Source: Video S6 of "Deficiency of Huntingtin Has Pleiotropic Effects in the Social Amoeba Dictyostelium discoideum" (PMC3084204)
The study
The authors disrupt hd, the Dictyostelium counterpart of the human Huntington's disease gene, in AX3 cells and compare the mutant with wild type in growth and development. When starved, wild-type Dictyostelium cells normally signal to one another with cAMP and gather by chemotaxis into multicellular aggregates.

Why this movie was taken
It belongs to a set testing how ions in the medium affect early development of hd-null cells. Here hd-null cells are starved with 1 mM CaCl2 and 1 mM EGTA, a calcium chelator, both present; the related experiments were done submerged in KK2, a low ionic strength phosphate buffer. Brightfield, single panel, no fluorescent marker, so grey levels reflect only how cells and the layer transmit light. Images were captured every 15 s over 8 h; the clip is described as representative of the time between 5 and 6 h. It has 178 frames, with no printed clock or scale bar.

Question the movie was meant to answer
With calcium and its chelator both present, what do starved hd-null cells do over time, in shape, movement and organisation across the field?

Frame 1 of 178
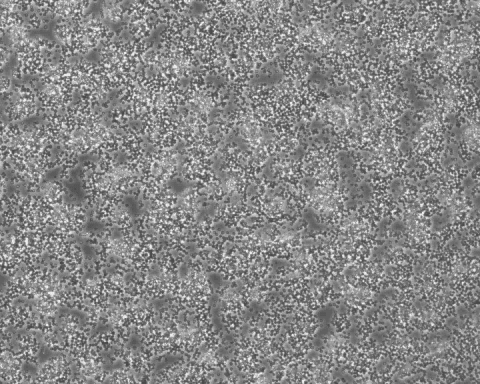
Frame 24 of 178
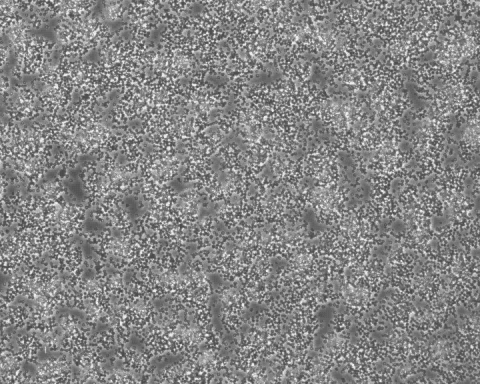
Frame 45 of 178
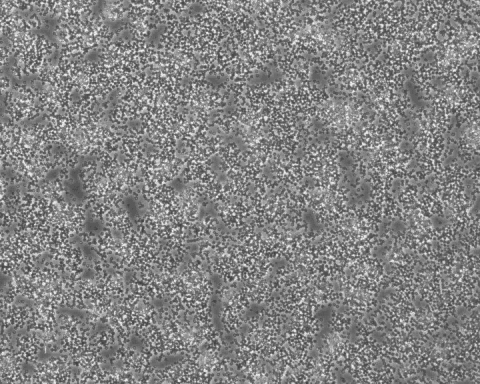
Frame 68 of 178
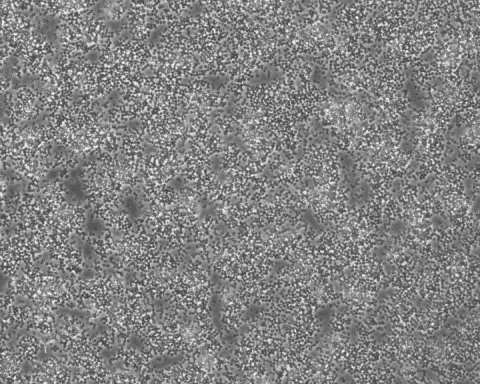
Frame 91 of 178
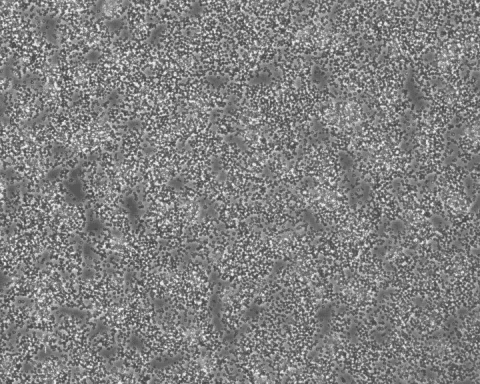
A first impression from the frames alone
Hd-null cells slow steadily without any visible trigger, an ageing-like arrest of the layer. Seen and measured in the notes: the distance a typical cell shifts in 3 minutes falls from about an eighth to about one fourteenth of a cell spacing, and the late frames (137 to 178) resemble one another far more than the early ones do. Starved cells at this stage would normally become more motile and polarised, so a gradual decline is unexpected. The notes say hd-null cells in their usual buffer keep nearly constant movement, which points to this medium. Inference: slow depletion of internal calcium or loss of protrusive actin, rising cell-substrate attachment, or jamming as the layer evens out. Only one movie is shown, so culture-to-culture variation is possible.

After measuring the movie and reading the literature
Starved huntingtin-null amoebae lose motion in calcium plus chelator
In one movie, starved slime-mould amoebae lacking the huntingtin gene, kept in calcium plus a calcium chelator, gradually lost about a third to a half of their already small movement, crowded and sparse cells alike, which resembles a slow chelator effect already described in normal cells.

No replicate of this condition, no EGTA-alone or wild-type-in-EGTA movie and no calcium readout exist, so what follows is one movie and its cause is inferred.

Starved Dictyostelium at 5-6 h normally become more motile. Here huntingtin-null cells in calcium plus EGTA do the reverse. Over 12 frames, median displacement falls from 0.57 to 0.31 px by optical flow and from 0.70 to 0.45 px by tracking; over 4 frames tracking falls 33%, over 1 frame only 19%. Texture change drops in 80 of 80 tiles, whatever their starting haze. The fall is smooth, and cells still move at the end, so 'arrest' overstates it. Drift, splices, focus and contrast do not account for it.

The other movies set its limits. By tracking, the same mutant with calcium alone does not slow (1.24 to 1.22 px over 4 frames) and wild type speeds up (0.94 to 1.18 px). This meets one of the first reader's tests: equal slowing in calcium alone would have refuted the claim. In plain KK2 the mutant slows slightly, 6-8% by displacement but in 76 of 80 tiles by decorrelation. So the direction is shared by both non-streaming mutant movies; only the size is particular to calcium plus EGTA, and with one well each, medium and well cannot be separated. Decorrelation also falls in the streaming movies as gaps open, so I rely on displacement.

Crowding is not the cause: sparse cells slow as much as mid-density ones while detected cells rise 9%. The layer does even out as piles resolve into single round cells, plausibly because mutant clumps lack EDTA-resistant adhesion (Fig 7). 'Ageing' in the glassy sense is unsupported; a decline within individual cells fits better.

The best cause is gradual calcium loss under EGTA, about 50%. The source says EGTA blocks rescue and cells 'become rounded', but I found no speed or time course, nor in its relevant figures. PMC555532 already describes wild-type and iplA-null cells in 10 mM EGTA, normal at 30 min, then rounding with strongly impaired motility, ascribed to emptied stores. This movie is a milder instance in another mutant, with a tenth of the EGTA and equal calcium, which weakens the depletion argument. A generally failing culture remains possible (about 28%). Whether loss of huntingtin makes cells specially prone is untested. The observation is real, modest, and a new case of a known kind.

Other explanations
1) General decline of starved, non-developing hd-null cells (osmotic stress, light, a poor or cooling well), about 28%. For: both non-streaming hd-null movies (2 of 2: S4, S6) decline; brightness also drifts. Against: S4 falls only 6-8% in displacement. 2) Clumps loosening and settling into an even layer, about 12% as main cause. It does occur: large-scale power 0.098 to 0.045, detected cells 2716 to 2968, bright piles resolve into single round cells, and the source shows hd-null cells lack EDTA-resistant adhesion (Fig 7), so a chelator should loosen them (inference). Against: slowing is unrelated to initial haze, and sparse cells slow as much. 3) Stronger attachment to the dish, about 5%: untestable here. 4) Jamming, about 3%: detected cells rise 9% only; lag-12 sparse 0.699 to 0.455 px, mid-density 0.704 to 0.445 px. For it: dense cells are slightly slower at lag 4 (0.432 versus 0.476 px early). 5) Contrast, focus, drift or splice artefact, about 2%: tested, not supported.

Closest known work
PMC555532 (opened), nearest: wild-type and iplA-null Dictyostelium in 10 mM EGTA are unaltered at 30 min, then round up by 0.5-1 h, with spontaneous motility strongly impaired; ascribed to emptied Ca stores. Same: delayed motility loss with EGTA in starved cells. Left as new: a continuous speed curve, in the hd-null mutant, at 1 mM EGTA with 1 mM Ca, and its independence of local density. PMC3084204 (source, opened): same movie, rounding and no streaming, no slowing. PMC1368985 (opened): cycloheximide makes cells round and stop; other cause. PMC3352040 (opened): review listing hd-null motility and cation-homeostasis defects; no time course in passages read. PMC11274586 (opened): review of Ca in motility. PMC13127560 (abstract only): creep in dense epithelia; different system.

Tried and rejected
Drift and splices; focus and contrast; method bias; regional origin (80 tiles); jamming; abrupt trigger. Results against or qualifying my reading: (a) flow suggested that S5 speeds up by 42%, but tracking shows no change, so I dropped 'accelerates' for S5; flow there is unreliable because frames decorrelate and gaps open. (b) 1-C also falls in S5 and S3 as streams and gaps form (lag 12: 0.832 to 0.486 and 0.742 to 0.335), so decorrelation alone does not distinguish conditions; displacement does. (c) S4 declines in 76 of 80 tiles. (d) Lag-1 tracking falls only 19%. (e) No blob-shape trend to rounding, though cells are too small here to test it. A check returned no output and was rerun smaller as a check. Residual periodicity was not interpreted. Clock: 178 frames at 15 s is 44.5 min, not the hour the legend implies, so absolute speeds are uncertain.

